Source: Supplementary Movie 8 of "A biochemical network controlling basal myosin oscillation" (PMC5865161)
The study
The authors image the basal side of the follicle cells that cover Drosophila egg chambers, in dissected, cultured egg chambers. They use genetics, live imaging, modelling and optogenetics to study how myosin II and its regulators, including the kinase ROCK, behave over time.

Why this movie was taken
It is the optogenetic test on ROCK. The follicle cell expresses LARIAT, a blue-light-inducible trap for GFP-tagged proteins meant to disturb their localization and function. The same 488 nm laser images GFP and activates the trap at each scan. A separate movie shows a cell without LARIAT under the same light. Three panels: left, merge of ROCK-GFP (green) and MyoII-mCherry (red, myosin II regulatory light chain); middle, ROCK alone in grey; right, MyoII alone in grey. The confocal plane is about 1 µm beneath the basal surface. One frame every 30 s; the printed clock runs from 0' to 20' (minutes). Scale bar 5 µm.

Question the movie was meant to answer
Do the distribution of ROCK-GFP and the level and pattern of basal myosin II change during blue-light illumination in a LARIAT-expressing cell, and if so, how?

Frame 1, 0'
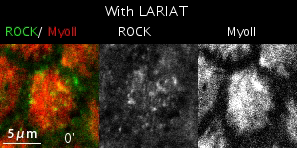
The follicle cells form an epithelium around the germline, with their basal side facing the basement membrane. Just inside that surface, each cell carries a sheet of actin bundles and myosin II. Other work shows that Rho1 activates ROCK there, and ROCK promotes phosphorylation of the myosin regulatory light chain, so motors assemble into filaments and pull; myosin phosphatase reverses this. During mid-oogenesis, basal myosin rises and falls over several minutes, and its tension helps elongate the egg chamber.

LARIAT should use light-driven CRY2 clustering to gather GFP-tagged ROCK through a GFP-binding nanobody. If ROCK sustains basal myosin, trapping it should weaken the network, though any early dip must be separated from an ordinary oscillation.

At 0' the central cell is in a myosin-rich state: MyoII-mCherry fills most of its basal cortex, densest along one side and in a patch near the opposite edge, and falls off sharply at the cell borders. Neighbours hold myosin too. ROCK-GFP is mostly diffuse, with small puncta and short curved accumulations over the central cell and near its edges. These could be native cortical ROCK or the first clusters, since this scan already delivers activating light; their later growth should help distinguish the two.

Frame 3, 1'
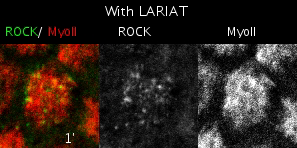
The central cell's ROCK still sits in small cortical foci, with no clear gain from trapping after the first minute of blue light. The curved accumulations give way to separate, rounder puncta, but the brightest of these are no brighter than at 0'. The diffuse haze of ROCK-GFP falls by roughly a third or more, yet it falls just as much over the neighbours, so bleaching or a small change of plane explains the darker background better than depletion into clusters. In Drosophila S2 cells, LARIAT clusters keep growing for about 5 min after a light pulse [PMC6406598], so a delay is expected here. Some puncta sit where ROCK was already enriched and may be native foci that later seed clusters.

Basal myosin has begun to soften but has not collapsed. The two dense MyoII regions dim, and a small myosin-poor spot opens beside one of them, while the network still spans the basal cortex. Myosin already assembled probably outlasts any first loss of available ROCK until phosphatase acts. The left-hand neighbour also dims while another brightens, so this dip could still be ordinary oscillation.

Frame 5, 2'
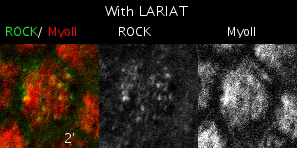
The central cell is losing basal myosin unevenly while its ROCK foci stay much as they were. MyoII-mCherry thins through the middle and lower part of the basal cortex, in steps over the minute, leaving a dense patch along the left edge and a weaker band on the opposite side. Several neighbours keep dense myosin, so bleaching alone is an unlikely cause. That favours a change within this cell, though neighbours can oscillate out of phase and one cycle could still look like this.

The ROCK puncta persist without growing or brightening, so capture by LARIAT is not yet evident; these may still be mainly native foci, or early capture may be offset by bleaching. More of them now lie toward the cell's two sides. The brightest one borders the surviving myosin patch. Perhaps ROCK there is active and sustains the patch, or that dense network simply disassembles more slowly. Elsewhere, phosphatase is probably beginning to outpace ROCK.

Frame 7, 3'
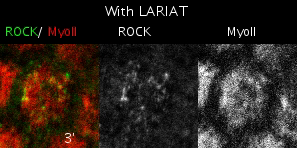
The central cell keeps thinning its basal myosin network, now to about 60% of its level at 0'. A myosin-poor gap opens in the upper middle of its basal cortex, just inside the ROCK foci on the right. The dense left-hand MyoII patch also weakens, leaving a patchy rim that includes the lower end of the cell. Local disassembly as phosphatase outpaces phosphorylation could produce this, as could remaining motors pulling the weakened network apart toward its edges.

At the left edge, the brightest ROCK punctum extends into a short bar, and those opposite form a loose chain, perhaps along the cortex. Taken together the foci neither grow nor brighten, so these are rearrangements of a constant amount of visible ROCK rather than evidence of progressive trapping. Myosin persists beside the bar but fades, so ROCK there is not sustaining it fully.

The left-hand neighbour regains strong myosin while the upper-right one dims. Neighbours are therefore still fluctuating out of phase, and bleaching cannot dominate. Whether the central cell recovers will be the decisive test.

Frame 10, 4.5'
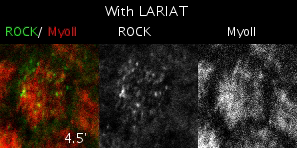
The central cell is rebuilding basal myosin on one side while the other stays weak, so its total hardly changes. Through 3.5' MyoII remains patchy; by 4' it strengthens along the lower left, and by 4.5' it forms a dense patch at the left edge while the right half remains sparse. Residual free ROCK, active ROCK in foci or an ongoing oscillation could drive this regrowth. Contraction could also gather existing motors there. The central gap partly fills rather than spreading, so the network is not simply hollowing out.

ROCK foci remain about as numerous and as bright as before, and the left-edge bar shortens into a compact bright spot, so LARIAT has still not visibly enlarged the pool of clustered kinase. That spot borders the dense myosin, yet foci on the right sit in sparse myosin: focus position alone does not predict local myosin level. The left neighbour dims while the right-hand one brightens until 4' and then slips back, so ordinary fluctuation remains a live explanation.

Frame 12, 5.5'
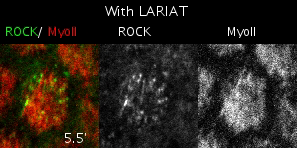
The central cell has now rebuilt basal myosin across most of its cortex, just as its ROCK rises, so the earlier loss was a partly reversible dip. Diffuse ROCK-GFP increases at 5', and by 5.5' the signal in foci jumps by nearly half, the first clear growth since the light came on. Some of the diffuse rise is shared with neighbours, so a small plane shift contributes, but the focus gain stays in this cell. In the LARIAT-free cell of the companion movie, ROCK also rises a minute or so before myosin, so a native recruitment pulse probably arrives here and LARIAT may be capturing part of it.

MyoII stays concentrated on the left at 5', then fills the weak right half by 5.5', leaving a fairly continuous network with only small sparse areas near the top. Recovery under repeated blue light means that enough ROCK remains active, free or clustered, or that another kinase supports assembly. The upper-right neighbour also gains myosin while the right-hand one dims.

Many ROCK foci lie toward the cell's periphery. The left-edge cluster lengthens again, and a thin ROCK streak appears through the middle, roughly parallel to a straight MyoII-rich edge at the upper left, perhaps aligned along basal actin bundles, though actin is unlabelled.

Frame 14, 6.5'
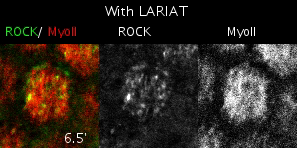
The central cell brings basal myosin to a second high, close to but below its level at 0' (a little over 80%). MyoII strengthens along the left and right sides and spreads into the upper left by 6.5', leaving only a small myosin-poor spot in the upper middle. The myosin-filled area also becomes about a tenth shorter, mainly from its lower end, as if the network were contracting the basal cortex; part of this is a shift of the whole cell. Trapping has therefore not blocked assembly so far, perhaps because enough ROCK is still free or clustered ROCK keeps some activity.

ROCK remains punctate and holds its recent gain: the bar at the left edge compacts into a bright focus beside dense myosin, and the central streak gives way to short, roughly parallel pieces.

The upper-right neighbour gains ROCK streaks at 6', then foci at 6.5' as its MyoII brightens. That fits ROCK recruitment driving a myosin pulse, although LARIAT clustering there cannot be excluded. The left neighbour dims, so cells still fluctuate independently.

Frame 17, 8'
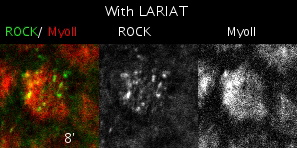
The central cell is entering a second decline in basal myosin, again on one side. MyoII is still broad at 7', then drops through the right half by 7.5'; the lower-right corner holds out briefly before weakening by 8', while a dense band persists along the left and extends into the upper left. The highs near 0' and 6.5' are spaced much like the several-minute oscillation known from other work, so the cell may still be cycling.

ROCK sharpens into fewer, brighter foci. Those on the right stand in thinning myosin, so these clusters apparently cannot maintain the network there, whereas the left-edge cluster still borders dense myosin.

The upper-right neighbour offers a contrast: its ROCK foci fade by 7', and its MyoII falls by 7.5–8'. That order fits transient native ROCK recruitment followed by myosin disassembly, making LARIAT clustering there less likely than I allowed. The central cell's foci instead persist through both myosin phases, suggesting that trapping uncouples ROCK's distribution from the myosin cycle.

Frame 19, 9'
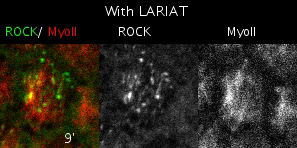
The central cell carries its second myosin decline into the side that had been holding out. MyoII fades from the lower-right corner by 8.5', then the broad left band narrows by 9' to a dense strip beside the left-edge ROCK cluster, with a fainter extension toward the top. The left neighbour loses myosin over the same minute, but the right-hand one gains it, so bleaching or focus alone cannot explain the loss, while ordinary cycling still could.

ROCK stays trapped and changes shape. The left-edge cluster enlarges, the upper-left foci become short parallel streaks, and a thin strand joins foci on the right, where myosin is sparse. Clusters are probably linking or spreading along basal actin bundles, whose direction the thin myosin extension may also follow. Clustered ROCK thus accompanies the last dense myosin on one side but not the other, perhaps because its activity or access to myosin differs locally. Whether myosin recovers again will help separate cycling from progressive loss.

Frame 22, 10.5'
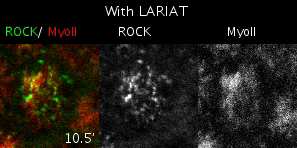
The central cell keeps losing basal myosin, down to about 40% of its level at 6.5', then brightens in one compact patch. MyoII dims along the left band through 9.5' and 10'. By 10.5' the lower half has thinned while the upper left strengthens. Local contraction could pull surviving motors together there, or ROCK activity could be starting to rebuild myosin from that corner. Background in both channels drops across the field in this last step, so the plane has probably shifted, and part of the lower-half loss may not be biological; the patch gains against that trend.

Trapped ROCK first lies in thin, roughly parallel strands, probably along basal bundles. Within the last 30 s these give way to many short foci across the cell, including the myosin-poor lower half, and the total signal in foci steps up again by about a quarter. The plane shift contributes, so fragmentation of the strands is uncertain, but the gain coincides with the first regrowth of myosin, as at 5.5'. The brightest ROCK cluster now sits below the densest myosin rather than beside it, although smaller foci overlap the new patch. The right-hand neighbour retains substantial myosin, so the loss is uneven between cells; cycling remains possible.

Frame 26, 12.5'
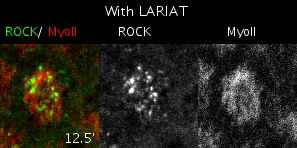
The central cell rebuilds basal myosin for a second time, but less fully: the high near 12' reaches only about two thirds of the one at 6.5'. MyoII spreads from the upper-left patch to the upper right by 11', then down both sides by 12'. By 12.5' it reaches the lower end as a fairly even oval network, thinner in the middle. The 10.5' patch therefore looks like the start of reassembly. It dims as the rest fills, so some motors may redistribute, but the broad gain suggests new assembly too.

Highs near 0', 6.5' and now 12' point to continued cycling while ROCK is trapped, probably driven by residual free or still-active clustered kinase, with shrinking amplitude. The shrinkage could reflect waning ROCK function, but the neighbours are also fainter than in the first minutes, so bleaching or a changed plane could share in it. The right-hand neighbour dips and partly recovers on its own schedule.

ROCK meanwhile coarsens: many short foci give way to fewer, brighter, rounder clusters, probably by merging and further capture. Several lie along the inner side of the myosin-rich rim, while myosin at the lower end fills in with few bright clusters, so large clusters do not mark where myosin assembles.

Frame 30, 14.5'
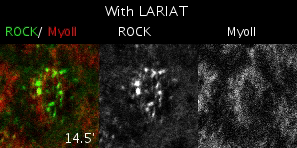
The central cell begins a third basal myosin decline, soon after its high near 12'. MyoII dims broadly by 13', a gap widens through the middle by 13.5', and the right and lower-right cortex then empties. By 14.5' a thin arc remains along the left and top. The upper-right neighbour gains myosin by 13.5–14' and the left neighbour strengthens by 14.5', so bleaching or a general focus change cannot easily explain the loss. Phosphatase is probably outpacing phosphorylation in this cell again; only the next few minutes can show whether this is another cycle or lasting weakening.

ROCK stays trapped and keeps coarsening. Two large foci persist on the left, the upper foci link into a short row, and those on the right align into a chain, together ringing the emptying centre. The right-hand chain lies in sparse myosin while the left pair borders the surviving arc, again showing that captured ROCK does not set local myosin level. Clusters may be joining along remaining actin bundles, or being carried outward as the central network loosens.

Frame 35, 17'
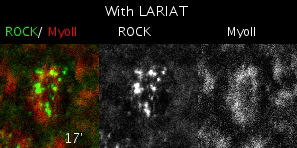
The central cell rebuilds basal myosin a third time, but the recovery is weaker again, about three quarters of the high near 12' and half of that at 6.5'. MyoII first strengthens along the surviving left arc at 15–15.5', spreads through the lower end by 16', then refills the right side. By 17' it forms a broad oval with a thinner centre. Successive highs about five to six minutes apart fit continued cycling with falling amplitude. Enough ROCK activity, free or clustered, or another kinase, apparently remains to drive reassembly, though less each time. Neighbours change differently: the left one dims at first, then regains a compact patch; their own highs are lower than early in the movie too, so the decline cannot be assigned to ROCK trapping alone.

ROCK clusters gain another step in total signal at 15.5', again as myosin begins to return, and then do not give it back. They also consolidate: the paired left foci fuse into one large cluster, the lower strands condense into a thick body, and the right-hand chain breaks into isolated foci. Myosin returns on the right despite that thinning, and at the lower end its densest region sits beside the cluster rather than on it. Where clusters lie thus does not tell where myosin assembles, even though ROCK gain and myosin return still coincide in time.

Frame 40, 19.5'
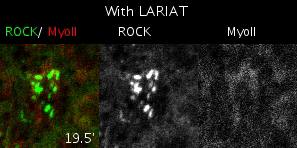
The central cell enters a fourth decline in basal myosin, and this one leaves its network fainter than earlier lows. MyoII thins at the lower end and through the middle by 18', while a band across the top holds until 18.5'. The upper-right neighbour stays bright over that time, so this first phase belongs to the central cell and fits phosphatase overtaking phosphorylation again. From 19' all the visible neighbours dim together. Their diffuse ROCK haze does not change much and the central clusters stay as bright and sharp as before, so a large focus change is unlikely, although a small slip could still dim a thin myosin sheet. Because the last fall is shared, it cannot be read as collapse caused by ROCK trapping in this cell.

Trapped ROCK remains highly clustered. The upper foci join into a row by 18–18.5', then split into short, roughly parallel pieces, perhaps following basal bundles, and the large left cluster persists. Some of these sit beside the surviving upper myosin, others in the emptied lower half. Persistent weakening remains possible, but would need recovery to fail while neighbours recover.

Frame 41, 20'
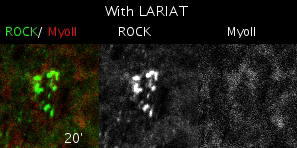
The central cell ends the movie low in basal myosin, with no recovery yet. MyoII-mCherry in its upper cortex breaks from a loose arch into faint patches, and the lower half stays nearly empty, but the total barely changes in these 30 s. The right-hand neighbour gathers a compact myosin patch at the same time, so basal cortex is still in view and neighbours can still concentrate myosin. Phosphatase probably still outpaces phosphorylation here, but the movie stops before showing whether this is a fourth trough or lasting weakening.

Trapped ROCK barely moves: the large left cluster, upper row and lower pair all persist, while the left neighbour's thin ROCK curve breaks into faint dots.

Over 20 minutes, LARIAT thus redistributes ROCK gradually and durably, with clear growth only after about 5', whereas myosin repeatedly falls and only partly rebuilds. Its level above background ends near a fifth of the start, but the neighbours end about as low. In the LARIAT-free cell of the companion movie, foci gain nothing overall and myosin reaches a second high above its first. That contrast supports weakening by ROCK trapping, while the shared fading here limits how much of the loss can be assigned to it.

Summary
Follicle cells regulate basal myosin through the balance between ROCK-dependent phosphorylation, which promotes filament assembly, and phosphatase; this balance is known from other work. In the central cell, ROCK already forms weak foci at 0', and these neither grow nor brighten for about five minutes. The signal in foci then rises from 5.5', and by 14.5' to 20' ROCK sits in a few large, bright, persistent clusters holding roughly three times the early signal. Gradual clustering fits LARIAT acting on myosin in the same tissue [PMC5399299].

Basal myosin fills the cell's cortex at 0', thins by 3.5', recovers by 6.5', and falls again to 10'. It rebuilds near 12' and 17' and ends at faint patches by 20'. Each high is weaker than the last: above background, about 80%, 50% and 40% of the starting level; lows also deepen. The best reading is a continuing oscillation of five to six minutes with shrinking amplitude. Trapping probably removes ROCK from use gradually, leaving enough activity for incomplete recoveries. Neighbours fluctuate on their own schedules without comparable clusters, but their myosin fades over the movie by a similar factor.

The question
Yes for ROCK, partly for myosin. ROCK changes from diffuse signal with weak foci at 0' to brighter foci at 8' and large, stable clusters at 14.5' and 20'. In the LARIAT-free cell under the same light, native foci are present from the start and show no net gain. Basal myosin changes from a dense, broad network at 0' to a one-sided one at 8', an arc at 14.5' and near absence at 20', with ever smaller recoveries. In the LARIAT-free cell it keeps oscillating, with a high near 14.5' above the one near 6'. This comparison supports myosin loss as ROCK is trapped. It does not establish cause from one cell each: neighbours beside the trapped cell fade about as much, they may or may not express LARIAT, and bleaching or plane changes (one near 10.5') may contribute.

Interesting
First, cluster signal grows in steps near 5.5', 10.5' and 15.5', each as myosin begins to return, and does not fall back in the troughs. In wild-type cells of the companion movies, ROCK appears around each myosin pulse and then leaves. LARIAT may therefore work as a ratchet, keeping part of each incoming ROCK pulse so that less is free for the next. Confidence is moderate for the steps, since the plane also shifts near 10.5', and low for the ratchet. Starting illumination at a chosen phase of the cycle would test it.

Second, dense ROCK clusters do not gather matching myosin: at 14.5' and 20' bright clusters lie in sparse cortex. Clustered kinase may be inactive or cut off from its substrate. I am confident of the mismatch, not the cause. Phospho-myosin staining, or trapping kinase-dead ROCK-GFP, would test it.

Third, the cluster field, often arranged in rows or a ring, narrows by about a quarter from 8' to 20' while keeping its length. Clusters may be carried inward along basal actin, or the basal surface may narrow despite falling myosin, perhaps under pull from neighbours. Confidence is low, since merging or focus change could do this. A membrane marker and far-red actin label with z-stacks, plus laser cuts in neighbours, would distinguish these.

